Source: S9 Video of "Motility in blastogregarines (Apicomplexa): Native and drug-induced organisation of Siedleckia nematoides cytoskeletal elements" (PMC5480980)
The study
The authors examine how the blastogregarine Siedleckia nematoides, a single-celled parasite from the intestine of the marine polychaete worm Scoloplos cf. armiger, moves. They treat living parasites with drugs acting on actin or on microtubules, watch their movement, and examine their cytoskeleton by electron and confocal microscopy.

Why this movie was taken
It is one of the drug-treatment recordings. Parasites detached from the host tissue are shown after 6 h in 30 µM cytochalasin D, which disrupts actin filaments and inhibits actin polymerisation, in filtered seawater. Controls, not in this file, were kept in seawater or in seawater with DMSO. It is a single-panel grey transmitted-light microscope view with no fluorescent marker. The elongated bodies are the parasites; the paper does not identify the round bodies and small particles around them. There is no printed clock or scale bar; frame interval and real duration are not stated. Many frames in the file are repeats.

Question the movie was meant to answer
How do detached parasites move, if at all, after 6 h in this drug, and which parts of the body take part?

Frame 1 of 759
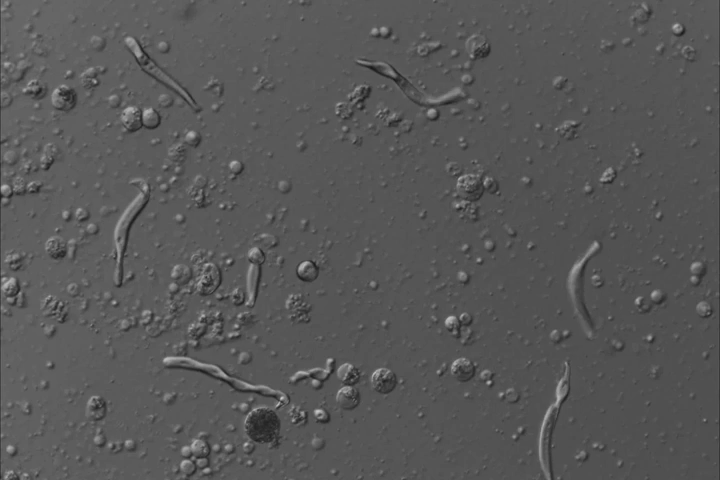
Siedleckia nematoides is a single-celled parasite that normally anchors its front end to the worm's gut lining while the rest of the ribbon-like body sways free. Here the cells are detached and lie in seawater among round, granular bodies, which may be shed host cells, though the paper does not identify them.

In many apicomplexan zoites, myosin beneath the plasma membrane pulls on short actin filaments coupled to surface adhesins, producing gliding. Blastogregarines also have microtubules beneath their layered pellicle, which could stiffen the body and perhaps help bend it. Cytochalasin D blocks actin assembly, so after 6 h this treatment tests how much bending, twisting or forward travel depends on actin filaments. Any remaining movement would favour a contribution from another system, although incomplete actin loss could also explain it.

At this moment the parasites keep their long, tapered form, so the drug has not rounded them up. Their postures differ: some are gently arched, others wavy or apparently twisted along their length, and a few have a hooked or pinched end. Such bends could be snapshots of active movement or fixed shapes left by treatment or detachment; one frame cannot separate these. The test is whether each cell changes its curvature, and where, relative to its neighbours.

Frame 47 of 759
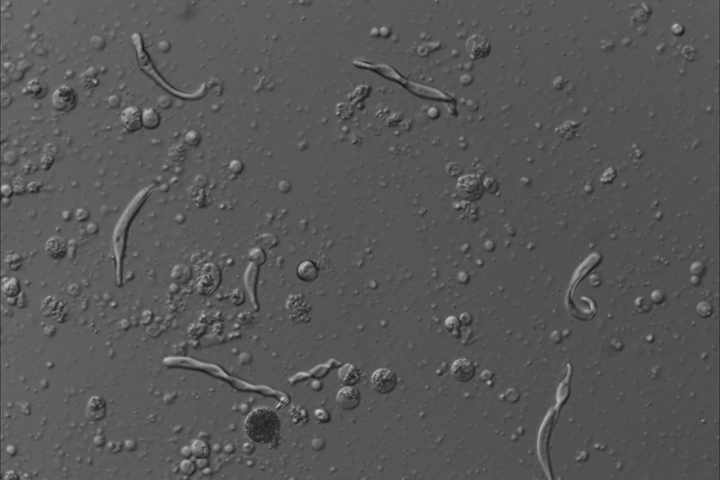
Several parasites are actively bending after 6 h in cytochalasin D, so the differing postures noted earlier are at least partly live movement. The most active cell, at the right, first bends at one end and then rolls that end into a tight hook, while its other half stays only gently arched. The upper-left cell curls one end from nearly straight. The upper-middle cell swings its bent end through straight and into a hook on the opposite side, so curvature can reverse, unless that end is rolling over. The left-hand cell straightens its hooked end. Round bodies beside them hold still, so a current cannot explain these separate, differently directed changes.

The force is therefore probably generated within each cell and applied unevenly along its length. Motors acting on the microtubules beneath the pellicle could do this by shortening or sliding one side relative to the other, but drug-resistant actin remains possible. No cell clearly travels; bending persists without evident gliding. The lower-right cell only deepens its arch a little and the long wavy cell does not change, so activity varies between individuals.

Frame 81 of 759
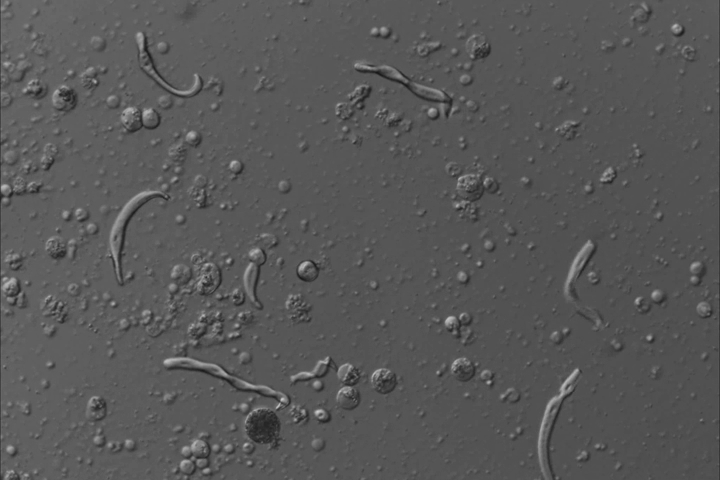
The parasites' bends are reversible, so the cells can both make and release curvature in cytochalasin D. The right-hand cell holds its hook briefly, then opens it in one sweep until the body is only shallowly bent; the swinging end blurs, probably because it leaves the focal plane. The curve lessens without clearly reversing, so elastic recoil of the pellicle and its microtubules could drive the opening once bending force relaxes, although active pulling on the opposite side is possible. Its other end shifts slightly, as expected when a free body swings one half.

Meanwhile the left-hand cell, straightened earlier, arches its upper end over to the side opposite its first hook, so it bends both ways unless that end has rolled, and the upper-left cell curls a tip. The lower-right cell flattens its arch quickly and then begins to rebuild it, while its narrow end tilts and appears to roll, suggesting local twisting. The long wavy cell stays fixed. Ends move most, the cells are not synchronised, and none clearly glides away.

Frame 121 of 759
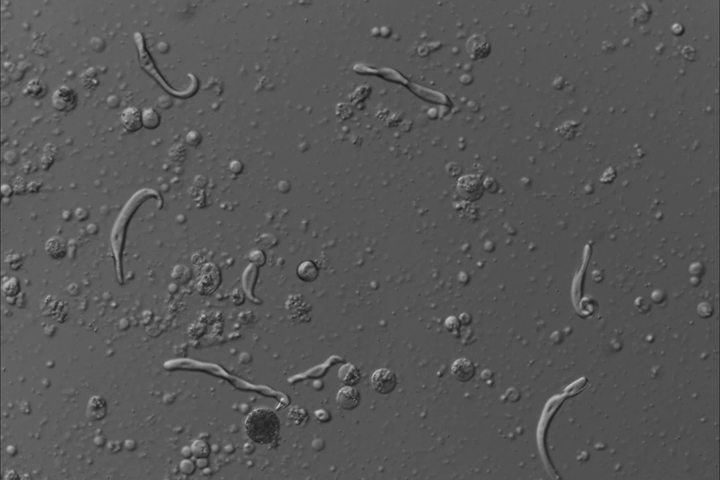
The right-hand parasite coils again after opening, so in cytochalasin D its cells can repeat the bending cycle. Its lower end, the one that swung out, first draws in as the body smooths into a shallow arc, then rolls into a tight coil. Elastic recoil might explain the earlier opening, but renewed coiling needs fresh force, concentrated near that end. The other half narrows at the same time, probably because the flattened body turns edge-on, which suggests that bending is coupled to twisting. Sliding or unequal shortening along the subpellicular microtubules could produce both, though this movie cannot identify the motor.

Other cells act independently: the left-hand cell hooks its upper tip more sharply, the lower-right cell tilts its end farther at the twisted neck, and the small crumpled cell extends beside its round neighbours. The long wavy cell remains still. No cell clearly glides away, so this shape-changing produces no obvious net travel.

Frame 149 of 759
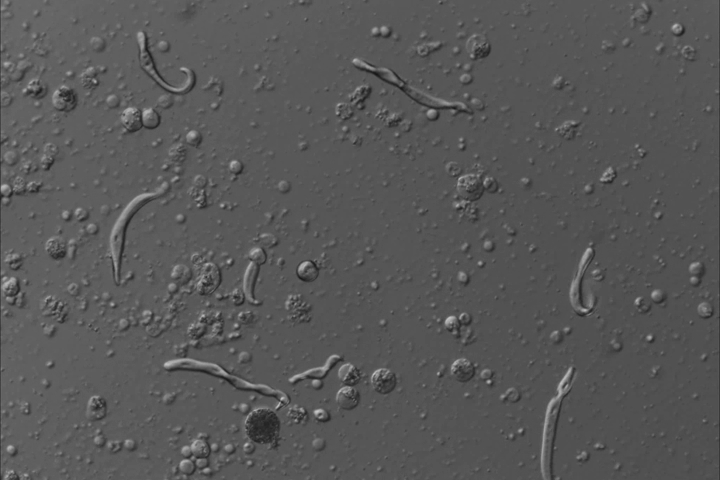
Several parasites now release curvature, each at its own pace, so unbending in cytochalasin D is a common phase of their movement. The left-hand cell holds its hook, then flicks it open quickly; its tip ends up angled slightly past straight, hinting at a weak bend the other way. Passive recoil to a straight pellicle would not easily give that, so active pulling on the opposite side becomes more plausible, unless the resting shape is itself curved.

The lower-right cell unbends more gradually, and along much of its visible body rather than only at the end. Its twisted neck persists while the arch flattens, suggesting that bending and twisting are at least partly separable, perhaps through local differences in how the subpellicular microtubules slide. The right-hand cell loosens its coil into an open hook, its end blurring out of focus, and the upper-middle cell extends a narrow tip. The upper-left cell keeps its hook and the long wavy cell stays still. No cell clearly glides.

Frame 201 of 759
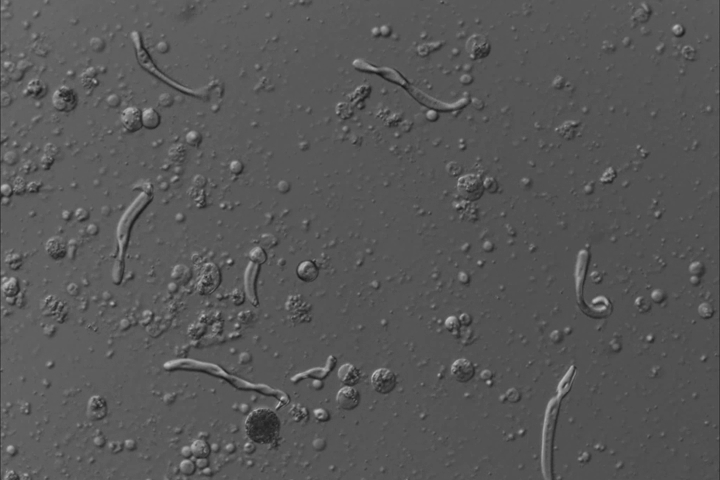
The right-hand parasite completes another full cycle in cytochalasin D, showing that repeated bending remains available after 6 h of treatment. Its hook sweeps open until the body is nearly straight, then the same end promptly curls back toward the side it left. The new coil is tighter and confined more to the end, while the opposite half stays almost straight. Curvature is therefore controlled locally, perhaps by sliding or shortening among subpellicular microtubules on one side, although residual actin is not excluded.

The upper-left cell holds its hook for most of this time and then releases it quickly, so that posture was neither permanent nor drug-fixed. The left-hand cell curls its upper tip back against its arc, as at the start of the movie, while its lower end broadens from a point to a paddle, probably as the flattened body rolls or twists. The upper-middle cell arches its tip more slowly, toward the side opposite its last hook, so it too has changed sides. The lower-right and long wavy cells scarcely change, and no cell clearly glides.

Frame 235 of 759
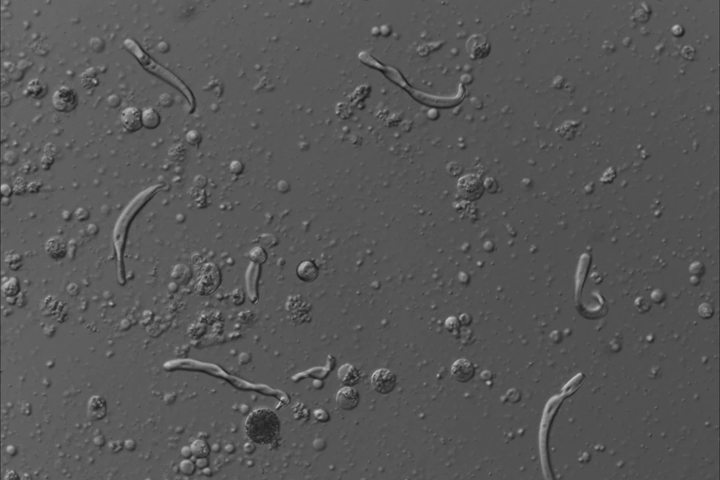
The upper-left parasite bends first one way and then the other, so it joins the left-hand and upper-middle cells in bending to either side in cytochalasin D. After its hooked end sweeps free, the cell passes through a nearly straight shape and then curves that end the opposite way. Recoil to a straight pellicle would not carry it past straight, so alternating sliding or shortening among subpellicular microtubules is plausible, although rolling of a curved body could mimic part of the reversal.

The lower-right cell gradually arches again along its visible length, keeping its twisted neck, so its earlier straightening was a pause rather than loss of activity. The left-hand cell opens its tip hook fairly quickly and settles into a smooth whole-body arc, while its paddle-like lower end narrows, probably by rolling edge-on. The upper-middle cell bends its end sharply, and the right-hand cell holds its coil before loosening it slightly. The long wavy cell stays still, and no cell clearly glides.

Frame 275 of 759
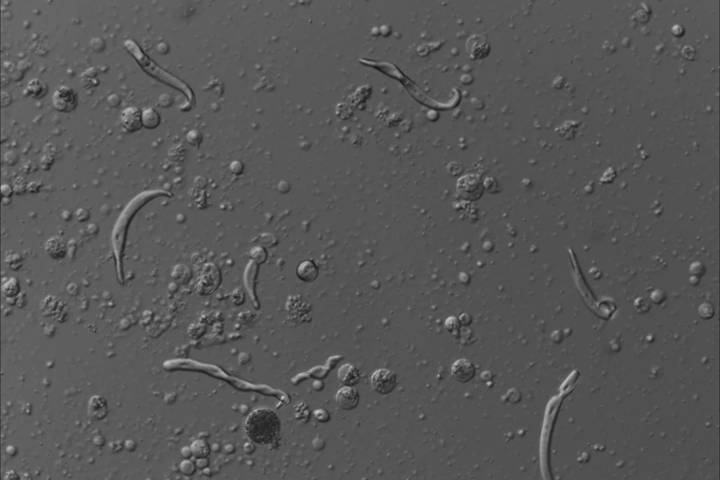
The right-hand parasite repeats its uncoil-and-recoil cycle in cytochalasin D, this time rolling the opposite half of its body as well. Its coil sweeps open quickly, the cell straightens, and the same end then curls into a small, tight loop. Between these two phases the far half narrows from a broad, blunt end to a thin point, probably as the flattened body turns edge-on. This strengthens the idea that twisting accompanies the bend cycle, as it might if subpellicular microtubules slide unevenly around the body.

The upper-middle cell shows a slower version: its blunt end narrows to a point while its opposite tip rounds into a wider hook. The upper-left cell deepens its reversed bend into a hook, making active bending on that side more likely than simple overshoot. The left-hand cell gradually tightens its arc, the small cell touching a round body bows, and the crumpled cell opens its upturned tip. The long wavy cell remains still, and none clearly glides.

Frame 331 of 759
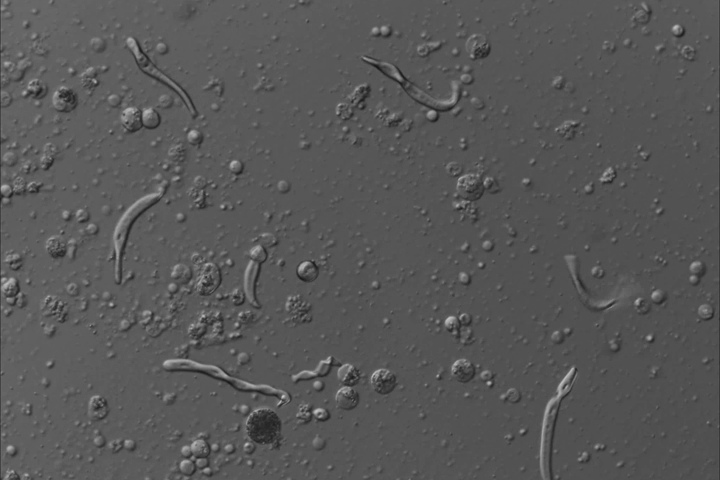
The treated parasites hold their bends for a long time and then let go quickly, a rhythm that suggests sustained tension followed by sudden release. The right-hand cell keeps its coil for most of the interval, then loosens it and sweeps the end open fast enough to blur. The upper-left cell's reversed hook also persists before straightening, while the upper-middle cell opens its hook and the left-hand cell flattens its arc and lifts its tip. These late releases nearly coincide, but the round bodies stay put, so a passing current is unlikely; chance overlap is the simplest reading. Bent subpellicular microtubules and pellicle could store elastic energy that drives the opening.

While the right-hand cell's coil holds, its far half widens from a point to a blunt end, probably by rolling. Twisting can therefore proceed without coiling or uncoiling, so my earlier coupling of the two was too strict. The crumpled cell draws in its upturned tip, the long wavy cell stays still, and none clearly glides.

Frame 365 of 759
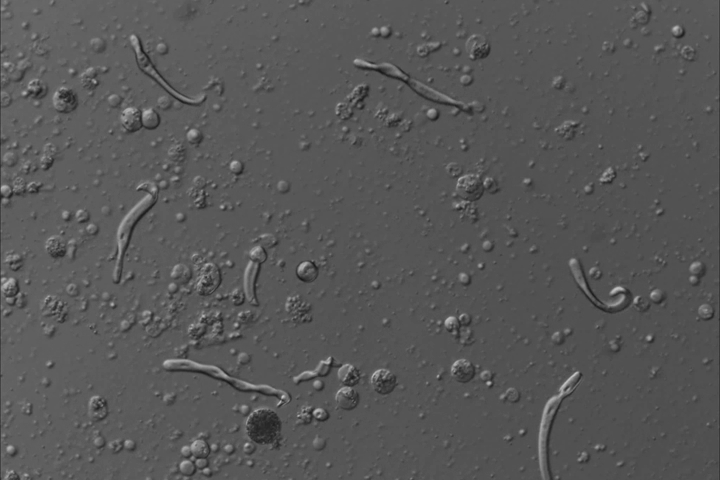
The right-hand parasite swings open and coils again with almost no pause while open; in cytochalasin D the long hold belongs to the coiled state. This is its fourth opening, and the openings come at nearly even spacing, every 80–92 frames of the file, so the cycle looks rhythmic. Its body sweeps into a shallow arc, then the extreme tip turns back first and the bend tightens into a hook on the same side. Bending that starts at one end suggests that force, perhaps from sliding between subpellicular microtubules, is switched on there before it spreads. The open body lies roughly 25–30° further round than in its previous open pose, so these one-sided strokes may be turning the cell without carrying it away.

The left-hand cell quickly curls its upper tip against the curve of its body, making an S. Two opposed bends in one cell argue for separately controlled regions, unless the tip is rolling out of plane. The upper-middle cell unhooks more slowly to nearly straight while its far end widens from point to blunt. The upper-left cell bends its lower end again, now opposite to the hook it has just released. The lower-right cell arches more. The long wavy cell stays still, and none clearly glides.

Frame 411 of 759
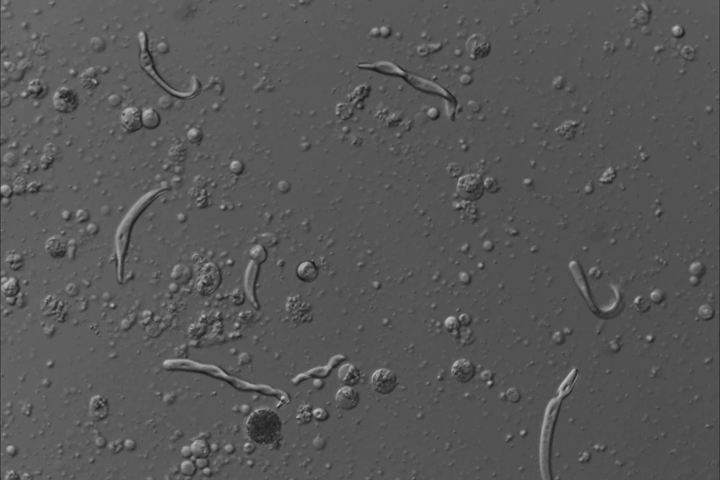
The upper-middle parasite bends its end from nearly straight into a sharp hook on the side opposite its last one, so in cytochalasin D it keeps changing sides. By the end its opposite half has narrowed from blunt to pointed, as it also did during the previous hook. That half broadened, however, during the first hook of the movie, so bend and roll are not strictly tied in this cell. Uneven sliding among obliquely running subpellicular microtubules could bend one region and twist another, although rolling of the whole body might also do this.

The right-hand cell repeats its usual course, holding its coil for most of the interval before opening quickly enough to blur the tip. The left-hand cell's opposed tip curl fades, leaving one smooth arc, and its lower end broadens to a paddle and narrows again as it does so; the S-shape was a temporary bend that may involve rolling. The upper-left cell deepens its hook, and the crumpled cell extends its tip toward a round body. The lower-right cell shifts only slightly and the long wavy cell stays still. Bending persists without clear gliding.

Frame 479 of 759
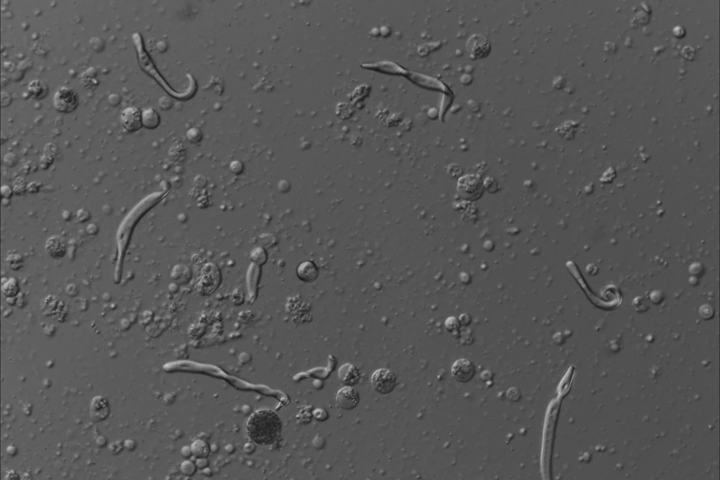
The right-hand parasite restarts bending almost as soon as it has opened, then slows: force in cytochalasin D rises quickly and is afterwards sustained. Its tip sweeps out to a shallow arc, turns back at once and winds into a spiral that tightens only slightly thereafter. The far half narrows to a point during reopening and early recoiling, then broadens while the spiral persists. Roll thus has its own timing, even if the same subpellicular microtubules carry both movements.

The left-hand cell bends its upper tip further along the body's arc, holds it, then releases it rather quickly until the tip angles slightly outward. The upper-middle cell deepens its hook slowly, and the hooked end itself broadens and narrows again, probably by local rolling. The upper-left cell tightens its hook slightly, the small cell touching a round body straightens, and the crumpled cell draws its tip back upward. The long wavy cell stays still. None clearly glides, so repeated force generation still yields no obvious travel; drug-resistant actin remains an alternative to microtubule-based sliding.

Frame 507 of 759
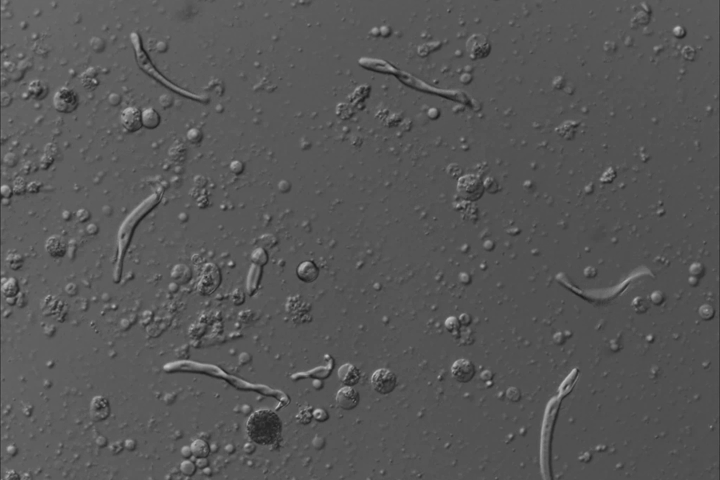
The three hooked or coiled parasites let go in close succession: the upper-middle cell first, then the upper-left, then the right-hand one, while the round bodies stay put. Near-coincident release has happened before, so a shared trigger cannot be excluded, though chance overlap of independent cycles still suffices.

The releases differ in pace. The upper-middle cell opens most of its hook early and then eases straight, as elastic recoil against viscous water should. The right-hand cell loosens its spiral slowly, then sweeps its end out fast enough to blur. Simple recoil after an abrupt release would be fastest at the start, so its bending force probably wanes gradually, or sliding on the opposite side drives the opening. Its tip finishes angled slightly outward, hinting at the latter unless it is rolling out of focus.

The upper-middle cell's far end broadens only after most of the unbending, so roll may follow bend in this cell. The long wavy cell stays still and none clearly glides.

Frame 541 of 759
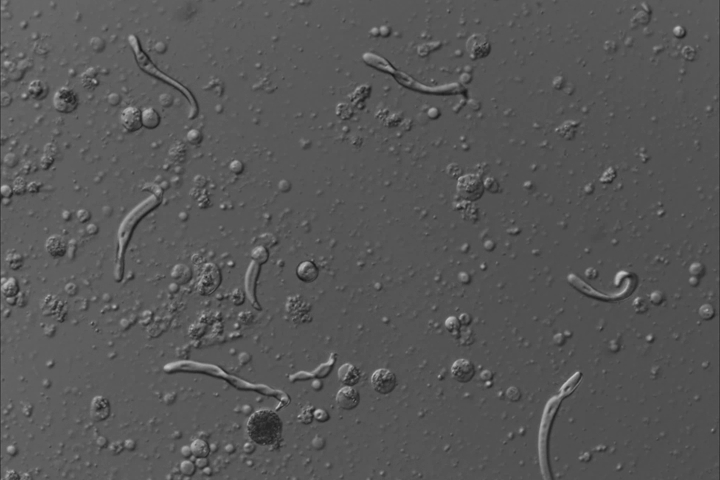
The right-hand parasite coils again with almost no pause after opening, so its bending machinery in cytochalasin D recovers quickly. It settles into a shallow arc, the extreme tip turns back first, and the bend deepens rapidly into a hook before slowing. Its opposite half broadens from a point to a blunt end during this fast early phase, whereas last time it broadened only once the spiral was formed. The timing of roll relative to bend is therefore variable, even if sliding subpellicular microtubules drive both.

The upper-left cell bends its lower end more slowly, opposite to its last hook and against the curve of its upper half, making an S. This is its third change of side, so it seems to alternate, and regional control of force is not peculiar to the left-hand cell. The upper-middle cell starts a shallow arch while its far end stays broad, consistent with roll lagging bend there. The small cell bows, the crumpled cell unfolds its tip and the lower-right cell arches slightly. The long wavy cell stays still, and none clearly glides.

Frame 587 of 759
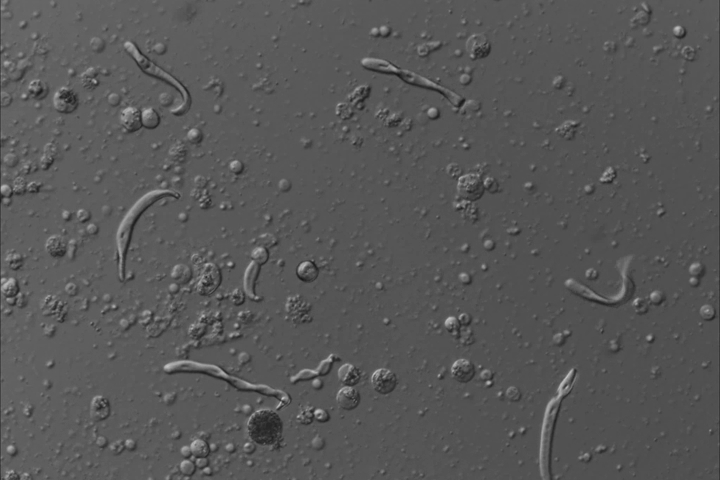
The right-hand parasite again holds its hook, loosens it slightly at the tip, then sweeps it open fast enough to blur. This slow-then-fast opening recurs in cytochalasin D, supporting bending force that fades before elastic recoil or opposing sliding takes over, rather than an all-at-once release. Its opposite half stays blunt throughout, so unbending does not require the roll seen in some earlier cycles.

Meanwhile other cells build curvature. The left-hand cell first points its upper tip outward, then arches it over gradually into a smooth bow ending in a fine tip. The upper-left cell bends its lower end from an S into a hook, and the small cell curls its free end. The upper-middle cell instead loses its shallow arch before it becomes a hook, with its far end still broad; that shortened bend leaves the suggested lag of roll behind bend untested. The long wavy cell stays still, and none clearly glides.

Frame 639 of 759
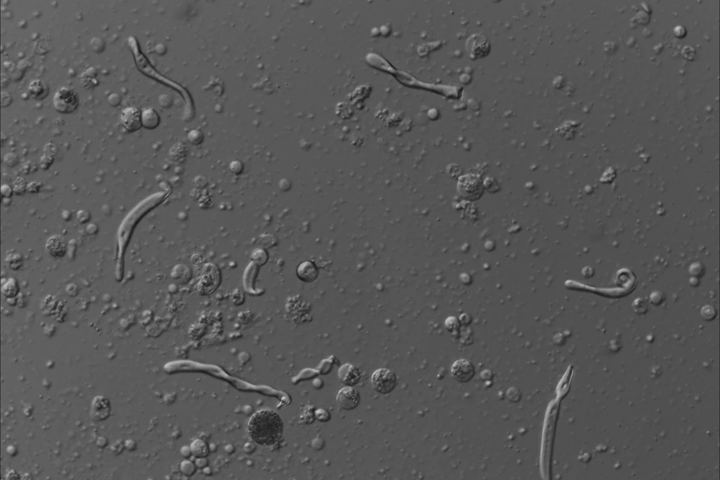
The right-hand parasite again goes straight from opening to coiling in cytochalasin D. It sweeps out to a shallow arc, its extreme tip turns back at once, and the bend rolls quickly into a loop that then tightens slowly. Its opposite half narrows to a point only as the body nears its straightest, then broadens as the loop forms. My last note was therefore premature: roll was not absent from that opening but came late. Roll may accompany the switch from unbending to bending, as if different groups of subpellicular microtubules slid in turn.

The left-hand cell holds its bow, then swings its tip outward rather quickly, leaving a shallower arc. The upper-left cell keeps its hook almost to the end before straightening abruptly, its end blurred. The upper-middle cell stays nearly straight, then lifts one end, which looks broad and blunt, while its far end simply stays broad, so its bend and roll have no fixed pairing. The long wavy cell stays still, and none clearly glides.

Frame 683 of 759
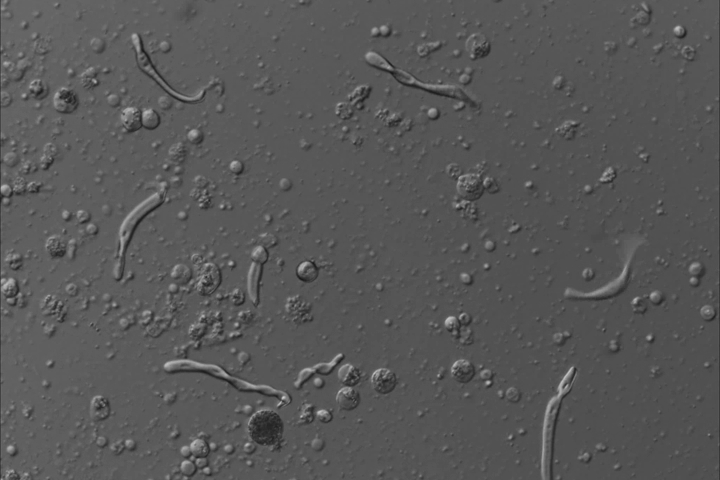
The upper-left parasite again bends to both sides in cytochalasin D: its lower end, first turned away from the rest of the body, swings through straight and then curls the opposite way, deepening gradually into a hook. Its last release therefore carried past straight, which passive recoil would not easily explain. Opposing sets of subpellicular microtubules sliding in turn remain a plausible source, unless the cell is rolling.

The right-hand cell holds its loop, loosens slightly, then sweeps open fast enough to blur, while its far half stays blunt. The upper-middle cell releases at almost the same moment, unfolding a narrow, blurred tip from its apparently broad end as the body lengthens. That end was thus probably curled out of the focal plane, so my earlier reading of it as broadened was likely wrong.

The small cell straightens its hooked end, the left-hand cell turns its tip slightly outward, and the crumpled cell shifts its twists. The long wavy cell stays still, and none clearly glides.

